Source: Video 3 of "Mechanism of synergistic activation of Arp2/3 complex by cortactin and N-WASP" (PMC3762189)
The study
The authors use purified proteins, single-molecule TIRF microscopy, bulk polymerization assays and mathematical modeling to ask how two activators of the actin-branching Arp2/3 complex, cortactin and N-WASP, work together.

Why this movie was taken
It looks at labeled cortactin on branched actin networks made beforehand. There are no cells. Actin (1 µM, 33% Oregon-Green labeled, green), 5 nM Arp2/3 complex and 30 nM VCA (the activating region of N-WASP) polymerized for 6.4 min in a chamber with a myosin-coated surface that tethers filaments. A solution with 1.5 nM Alexa568-cortactin (residues 1-336, red) and 0.1 µM actin monomers was then flowed in; frames at about 1 s of the video are out of focus because of this. Single two-color overlay. Six red images were taken per green image, 50 ms exposures, red channel at 5 frames per second; many frames of the file are duplicates. No clock or scale bar is visible in the two frames supplied; camera pixels are 106.7 nm if the file was not resized.

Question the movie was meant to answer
Do single cortactin molecules associate with a preformed branched actin network, and if so where and for how long?

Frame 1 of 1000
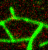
This is a branched actin network built from purified proteins. VCA binds Arp2/3 complex and supplies it with actin monomers. On the side of a mother filament, the activated complex then nucleates a daughter, typically at about 70°, and stays at the junction holding the daughter's pointed end. Cortactin 1-336 retains the acidic N-terminus that binds Arp2/3 complex and the repeats that bind filamentous actin, so it could settle at junctions, along filament sides, or both. The experiment asks which sites single cortactin molecules choose and how long they stay.

The network is already assembled and tethered to the myosin surface, and Oregon-Green actin shows filaments meeting at several junctions. A short filament rising from the upper filament looks like a daughter branch, with its free end probably the growing barbed end. Other meeting points could be branches or just crossings, since Arp2/3 complex is unlabeled. The thickest, brightest stretch is probably several filaments lying together.

Cortactin has probably not arrived, because the flow-in disturbance comes later. The Alexa568 channel shows only scattered speckle on and off actin. A faint excess at the base of the short branch is no stronger than some background patches, so I would not call it bound cortactin; it serves as a baseline for that junction.

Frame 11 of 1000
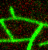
The network flexes between its myosin tethers while its connections hold. The far-left junction and adjoining filaments shift together, and the upper filament straightens, yet the short daughter stays attached and the lower junction barely moves. Thermal bending of loosely tethered segments is the likeliest cause, although early flow could also pull on them. Actin is imaged less often than cortactin, so the shift appears as one step and its true speed is unresolved. No clear elongation is visible at the daughter's free end.

I should revise my reading of its base: the weak Alexa568 excess there recurs in several successive cortactin exposures, then is gone after the network shifts. That persistence makes random noise less likely and fits brief binding at a branch. However, the flow-in disturbance has not yet appeared, so a fluorescent contaminant is also possible. Loss of signal could mean dissociation, bleaching or movement out of the TIRF field. Stable cortactin binding is not yet established.

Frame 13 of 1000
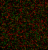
The solution carrying cortactin is most likely entering now, and the actin network is hidden rather than dismantled. Every filament, including the thick bundle, vanishes from the Oregon-Green signal at once, leaving only speckle in both channels. Depolymerization takes subunits from filament ends, typically a few per second or slower, and each micrometre holds about 370, so it could not erase the whole network this fast. Loss of focus during flow explains it better, though detachment of some filaments can only be excluded once focus returns.

The incoming 0.1 µM actin is near the usual barbed-end critical concentration, so existing filaments should neither grow nor shrink much. The exchange probably also dilutes free Arp2/3 complex and VCA, limiting new branching.

Cortactin binding cannot be judged here. Because the weak Alexa568 excess at the daughter's base came before this disturbance, a fluorescent contaminant is a likelier source than the cortactin being flowed in. Chance noise fits less well, since the excess recurred at one place over successive exposures.

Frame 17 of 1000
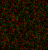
No visible change in the actin network or in cortactin binding can be read over this interval, as both are still hidden by the flow-in disturbance. The faint Oregon-Green pattern stays essentially the same, so it is probably one actin exposure repeated while cortactin is imaged. The network's disappearance therefore rests on a single actin image, and these frames add no independent evidence that filaments are intact or lost.

The Alexa568 speckle, in contrast, rearranges between successive cortactin exposures, and no spot holds its place as a bound molecule should. Unbound cortactin diffuses too fast to form a spot in 50 ms and would add only diffuse haze, but out of focus even a bound molecule could be missed. Sparse binding would be expected anyway: at 1.5 nM and a typical protein association rate of 1–10 per µM per second, a given junction would probably wait a minute or more for its first cortactin.

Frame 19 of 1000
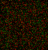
The branched network remains hidden, and no cortactin binding can be read. The Oregon-Green speckle has rearranged, so this is probably a fresh actin exposure. It again shows no filament, daughter branch or bundle, so the loss of the network no longer rests on one actin image, as I said last time. With six cortactin exposures per actin image at 5 per second, the disturbance has probably lasted at least about a second. A second blank image still cannot separate defocus from detachment; the test is whether the same junctions return.

I expect most of them to survive. In other work, branches made by Arp2/3 complex have half-lives above 30 min when no tension acts on them (PMC10903444), although pulling forces such as flow drag can speed up their loss. No Alexa568 spot holds its place from the previous frame, so cortactin's arrival at the filaments is neither shown nor excluded.

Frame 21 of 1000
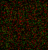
The network stays hidden, and this interval tells us nothing new about its filaments. The Oregon-Green pattern matches the previous one, so the same actin exposure is probably being shown again. Only the cortactin channel has refreshed, and its Alexa568 speckle rearranges across the field. A few places now seem to combine both labels, but new Alexa568 speckle has simply fallen on unchanged actin-channel noise, so this is not cortactin meeting actin.

The lack of a clear rise in Alexa568 haze does not mean cortactin is absent. At 1.5 nM, a TIRF layer about 100 nm deep holds only about one free molecule per 10 µm² of surface at any instant, and each diffuses through it in well under a millisecond. Cortactin could therefore already surround the filaments without being noticed. It should become visible only when a molecule binds and stays put over successive exposures, once focus is restored.

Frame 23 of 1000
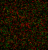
The branched network shows no readable change, because the flow-in disturbance still hides it and the Oregon-Green pattern again looks like the same actin exposure. Only cortactin has been imaged afresh. A few stronger Alexa568 patches near the middle of the field had no counterpart in the previous exposure, but they are irregular and little brighter than speckle elsewhere, so I would not call them cortactin landing on filaments. The apparent overlap of both labels near the centre loses its Alexa568 part while the actin pattern stays, which supports the earlier reading of chance noise.

Cortactin exposures are about 200 ms apart, so a molecule bound for a second or more would recur in about five or more, while a much shorter contact could fall between them. Any Arp2/3 complex built into junctions should survive the exchange of free protein, so binding sites for cortactin probably remain, but this frame cannot show that.

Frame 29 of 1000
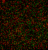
The actin network still cannot be read, but a third actin exposure narrows the possibilities. The Oregon-Green pattern is new, then holds while cortactin is imaged, and again shows no filament, junction or bundle. At about 1.2 s per imaging cycle, the network has probably been out of view for about three seconds. That is still far too short for depolymerization, so defocus remains the best explanation, with detachment not excluded.

The Alexa568 signal gives one weak candidate: a broad patch at the upper-left edge of the field, larger and brighter than the speckle, which was absent just before. It could be a cortactin molecule near the surface, stuck nonspecifically or bound to an unseen filament, or a passing aggregate. One appearance cannot separate these. Binding would require it to recur in the next cortactin images and to lie on actin once focus returns.

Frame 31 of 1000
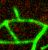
The branched network has survived the solution exchange. Oregon-Green actin returns in a single step with the short daughter still on the upper filament, the same far-left and lower junctions, and the thick bundle. Filaments could not have disassembled and rebuilt the same arrangement within seconds, so defocus explains the blackout, and wholesale detachment, which I had left open, is now ruled out. Flow drag evidently did not break these connections, which fits daughters held by Arp2/3 complex and filaments held by the myosin tethers, though some of the meeting points may still be crossings.

Cortactin should now be in the chamber, but none is convincingly bound. Faint Alexa568 excess overlaps actin at the far-left junction and on the bundle, no stronger than patches on bare surface. The earlier upper-left candidate recurs at the same place but lies away from any visible filament, so it is more likely stuck to the surface than bound to this network. Any real binding should now appear as a spot that stays on actin over successive exposures.

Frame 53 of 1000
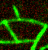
The tethered network keeps flexing but holds its connections. The right half of the upper filament straightens and then bows again, while the separate short filament at lower right swings one way and back. Such reversals fit thermal bending between myosin tethers better than steady flow drag. The daughter's visible length creeps from about 1.4 to 1.5 µm. At 0.1 µM actin, growth would add almost nothing in these few seconds, so either its free end settled more fully into the TIRF layer or leftover monomer from the assembly mix still feeds it.

Cortactin is probably now present: the Alexa568 channel shows brief spots that stand out from speckle. One, inside the loop, keeps its place across at least two sampled exposures, then fades; a brighter one at the lower edge is soon gone. Neither lies on visible actin, so brief nonspecific sticking to the surface is likely, though a contaminant is possible. Flecks at the far-left junction and near the daughter's base do not hold position, so cortactin binding to branches remains undemonstrated.

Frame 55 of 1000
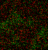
The branched network is probably still intact but has gone out of view a second time. The sharp Oregon-Green filaments and thick bundle give way in one step to faint, broad actin haze that roughly follows the far-left junction, the upper filament and the bundle. Leftover haze in the network's own layout points to defocus more directly than the first blackout did. It argues against depolymerization or the network being washed away, though loss of individual branches can be judged only when focus returns.

A second disturbance also makes the timing of cortactin's arrival less certain. Either blackout, or both, could mark the flow-in, so my statement that cortactin was probably present between them was too confident, and the brief off-actin spots seen then may have been contaminants.

An Alexa568 fleck near the upper filament's former position stands out slightly, but in a single defocused exposure it cannot be called bound cortactin.

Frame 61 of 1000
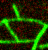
The branched network has come through the second disturbance intact, so the faint haze was defocused actin. Oregon-Green filaments return in a single step, with the daughter on the upper filament, the far-left and lower junctions, the thick bundle and the separate lower-right filament all present. Retention through two disturbances fits firm Arp2/3 junctions and myosin tethers, though the force on them is unknown.

The geometry supports a real branch for the daughter, which meets the upper filament at about 67° and stops there rather than crossing. The left diagonal filament also stops at the lower filament, but at only about 52°, so it fits the usual 70° less well unless bending has lowered the angle. Since Arp2/3 daughters lean toward the mother's barbed end, the upper filament probably has its barbed end pointing left, and the lower filament perhaps does too.

Cortactin has probably been delivered by now, but none is convincingly bound. The fleck near the upper filament has not persisted, a faint Alexa568 patch inside the loop lies off actin, and mixed signal on the lower filament is no stronger than background.

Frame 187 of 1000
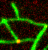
A cortactin molecule has most likely bound a branch junction and stayed. A compact Alexa568 spot arrives at full brightness within 0.4 s where the left diagonal filament meets the lower filament, and it holds there steadily for about 11 s, through the current frame, while neighbouring filaments flex. The one-step arrival and flat brightness fit a single molecule. Its stay supports my reading of that meeting point as a real branch. In other work cortactin bridges Arp3 and the first daughter subunits (PMC11102864), but the spot is too large to resolve which contacts hold it here.

Before that, another clear spot sat partway along the left diagonal filament. It stayed about 12 s, blinking off briefly, then flickered and faded. That is long for contact with a filament side, so it could be cortactin on bound Arp2/3 complex without a daughter, or repeated rebinding. The daughter's base has no comparable spot, as expected if binding is infrequent at 1.5 nM. Other bright spots lie off actin, one recurring at the same place near the lower edge, so nonspecific surface sticking continues.

The daughter's visible length increases from about 1.6 to 2.0 µm, mostly early in the interval, near ten subunits per second. That is faster than 0.1 µM actin should allow, so leftover monomer or settling into the TIRF layer may contribute.

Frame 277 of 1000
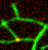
Cortactin stays on the branch junction where the left diagonal filament meets the lower filament, and it is now clearly attached to the network rather than to the surface beneath it. Late in the interval the lower filament bows toward the loop by about 0.2 µm, and the Alexa568 spot moves with the junction, which a molecule stuck to the chamber floor would not do. The spot is present in every sampled exposure with no obvious step in brightness, so it has stayed about 18 s beyond the earlier note, though undetected replacement is possible. Simultaneous contact with Arp2/3 complex and actin probably slows its release.

Filament sides hold cortactin more weakly here: spots on the left diagonal filament, the lower filament, the daughter's side and the top of the bundle each last only one or two sampled exposures, under a second, although bleaching could also end them. A bright spot off actin is equally brief, consistent with surface sticking. The daughter's base remains unoccupied.

The upper filament fades beside the swinging far-left junction, probably because it lifts out of the TIRF layer, though a break is not excluded.

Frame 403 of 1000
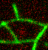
Cortactin disappears from the branch junction where the left diagonal filament meets the lower filament, but the branch stays. The Alexa568 spot holds its brightness, then is gone within 0.4 s and does not return, with no dimmer stage. That one-step loss after about 40 s in place fits one molecule dissociating or its dye bleaching. The diagonal filament still meets the lower filament while its far end swings widely, so Arp2/3 complex probably holds the junction without needing this cortactin.

A new Alexa568 spot then occupies the point where the lower filament meets the thick bundle. It stays for about 4.6 s in every sampled exposure, then leaves in one step, so this is real but shorter binding, to a branch, a crossing or a filament side. A spot midway along the lower filament lasts a single exposure. Another spot, off actin beyond the daughter's free end, lasts about 11 s before vanishing, so persistence alone does not prove binding.

The upper filament is visible again beside the far-left junction, so its earlier fading was probably lifting out of the TIRF layer, not a break. The daughter's visible length falls slowly, by about one or two subunits per second, so slow depolymerization or gradual lifting of its end is possible.

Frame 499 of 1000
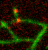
Cortactin has now bound the second branch junction, at the daughter's base, which was empty in earlier notes. A compact Alexa568 spot appears there in one step about a third of the way through the interval and is present in every later exposure, about 12 s so far. It shifts slightly over that time along with the junction, so cortactin probably moves with the network. Together with the long stay at the lower junction, which remains empty, this favours branches as longer-lived sites, probably because Arp2/3 complex and actin both contribute contacts.

A second spot of similar brightness then arrives on the daughter's side near its free end and has held for over two seconds. It outlasts most side contacts, so it could be stable side binding, Arp2/3 complex without a visible daughter, or a molecule on the surface beneath. In contrast, a spot on the upper filament early in the interval lasts a single exposure.

The daughter's visible end draws back by roughly 0.2 µm over the interval, about four subunits per second. Slow depolymerization could account for that, and so could lifting of the end out of the TIRF layer. The final dimming of the whole network is sudden and is a brief loss of focus on top of steady bleaching.

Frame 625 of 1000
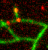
Cortactin now stays on the daughter branch at two sites. At the daughter's base, the Alexa568 spot is present in every sampled exposure, so this junction has been occupied for about 38 s, matching the long stay seen earlier at the lower junction, which is still empty.

The spot near the daughter's free end also persists throughout, about 28 s so far. When the daughter swings aside, this spot swings about 0.3 µm with it while the spot at the base stays put, so it rides on the filament rather than on the surface beneath. It could mark Arp2/3 complex bound without a visible daughter, a very short unresolved branch, or cortactin held unusually long on a filament side.

A third spot appears late, where the dim end of the upper filament approaches the far-left junction, and holds for about 5 s; probably another binding event. One place midway along the lower filament lights up several times, each for about a second or less, and a neighbouring place once, as expected for weak side binding. A spot off actin recurs at one place, probably a sticky surface site.

Actin sharpens again, so the last dimming was mostly a brief loss of focus. The daughter does not lengthen: its visible end stays near 1.45 µm, so the earlier shortening has stopped but not reversed.

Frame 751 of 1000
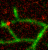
Cortactin leaves the daughter's base after a long stay, and the branch remains. The Alexa568 spot keeps its brightness until just before this frame, then is gone within 0.4 s, with no dimmer stage; it had been there about 62 s. The daughter still meets the upper filament, so this repeats the lower junction: one cortactin dissociated or its dye bleached, while Arp2/3 complex probably holds the branch.

Near the daughter's free end, cortactin was lost much earlier, in the first two seconds of the interval, also in one step after about 29 s. The daughter's end does not visibly shorten afterwards, and no side branch has emerged, so I now lean toward unusually long side binding or Arp2/3 complex without a daughter over a new branch.

The third cortactin, beside the far-left junction, has stayed throughout, about 30 s so far. That duration suggests a branch where the dim upper filament ends, but its slight shifts do not prove it moves with actin.

The thick bundle's lower end splays late on, supporting several filaments lying together.

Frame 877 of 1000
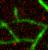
Cortactin leaves the third long-lived site, beside the far-left junction, while the actin there keeps its arrangement. The Alexa568 spot stays bright until about two-thirds of the way through the interval, then is lost, after about 48 s. Dissociation or bleaching would explain this. The duration resembles the stays at the two clearer branches, but the spot hardly moved, so surface sticking is still not excluded and a branch there remains a guess. The actin gap between this junction and the left end of the upper filament is now hard to see across, which argues for a filament end there or a segment lifted out of the TIRF layer.

In contrast, a cortactin spot midway along the lower filament, away from either junction, appears in one exposure only, fitting weaker binding through the actin repeats alone. Off-actin spots inside the loop are also brief, so a chance surface hit is possible. A weak patch recurs just below the lower junction, off actin, and is probably surface sticking.

A very bright actin structure abruptly enters at upper right and swings. New growth at 0.1 µM actin could not build it within one actin exposure to the next, about 1.2 s; a preformed bundle probably drifted or swung into the TIRF layer.

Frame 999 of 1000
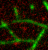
Cortactin leaves all three of its long-stay sites empty over about the last 24 s. The daughter's base, the lower junction and the far-left junction carry no persistent Alexa568 spot, but the daughter and the left diagonal filament stay attached, so Arp2/3 complex probably holds these branches without bound cortactin. The upper filament's left end no longer visibly reaches the far-left junction, so that meeting point is the least secure.

On the daughter's side near its free end, a cortactin spot comes and goes several times, each for a fraction of a second. It lies near the earlier long-lived spot, so this place may bind repeatedly; side binding, Arp2/3 complex without a daughter and a sticky surface patch all remain possible. An unusually bright Alexa568 spot off actin, possibly an aggregate, stays about 3 s and then returns at the same place, fitting surface sticking.

The bright actin bundle swings and partly leaves. A compact actin particle appears beside that off-actin spot and stays nearby, probably a drifting fragment, since nucleation at 0.1 µM actin would be too slow.

Overall, cortactin stays longest at likely branches, about 40 s and 60 s, although bleaching may shorten these times and the sample is small.

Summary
VCA and Arp2/3 complex built this actin network beforehand, and myosin tethers it to the surface. The times here take each file frame as one cortactin exposure at 5 per second, because the actin image changes every six frames, matching the stated six-to-one ratio.

Two disturbances hide the filaments, at about 2–6 s and 11–12 s. The same junctions return each time, so neither destroyed the network.

Cortactin then binds rarely, as expected at 1.5 nM. A spot partway along the left diagonal filament lasts about 12 s from 17 s. One molecule occupies the lower junction from about 26 to 66 s, another the daughter's base from 87 to 149 s, a third sits near the daughter's free end from 97 to 127 s, and a fourth beside the far-left junction from 120 to 168 s. Most other spots on filament sides last a second or less. By 200 s these sites are empty, but the two clear branches remain, so Arp2/3 complex probably holds them unaided.

The filaments flex throughout, which is probably thermal motion. The daughter's visible length rises from about 1.4 to 2.0 µm by 25 s, falls slowly to 1.45 µm by 100 s, then holds. Growth followed by slow depolymerization could explain this, as could its end moving into and out of the TIRF layer. The actin signal also fades steadily, as expected from bleaching.

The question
The movie answers this partly. Cortactin does associate with preformed network: at frames 187–277 its spot occupies the lower junction and moves with it, which surface sticking would not do. It is absent by frame 403. The daughter's base is occupied in frames 499–625 and empty at frame 751.

These two likely branches held cortactin for about 40 and 62 s, arriving and leaving in single steps, as one molecule would. Side spots mostly lasted one or a few exposures, but two lasted longer: about 12 s on the left diagonal filament and about 29 s near the daughter's free end.

Branch preference is therefore supported but not measured. Events are few, Arp2/3 complex is unlabeled, some spots stick to bare surface, one for 11 s, and bleaching can mimic departure. Frames 1–61 show no convincing binding.

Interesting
1. Both clear branches outlast cortactin's disappearance (frames 403 and 751). Cortactin may be a transient visitor rather than a lasting clamp. I am fairly sure that the branches stay, but less sure that cortactin left rather than bleached. Varying laser exposure would separate these, and debranching rates with and without cortactin would test stabilization.

2. Cortactin holds near the daughter's free end (frames 499–625) and briefly reappears close by before frame 999, with no visible branch. The long-lived spot swings with the daughter, so it is on the filament, not the surface. It could be Arp2/3 complex bound to the filament side without a daughter, or unusually strong side binding. Confidence is moderate that it is bound to actin, low on which. Labeled Arp2/3 complex, or cortactin unable to bind it, would discriminate.

3. The far-left long stay may not mark a branch. The daughter's angle, about 70°, suggests that the upper filament's barbed end points there, and the left diagonal filament probably ends there too, suggesting overlap or crossing. The upper filament's left end later no longer visibly reaches this junction. Confidence is low to moderate, since the diagonal meets the lower filament at only 52–59°. Filming assembly from the start would show where each filament began.

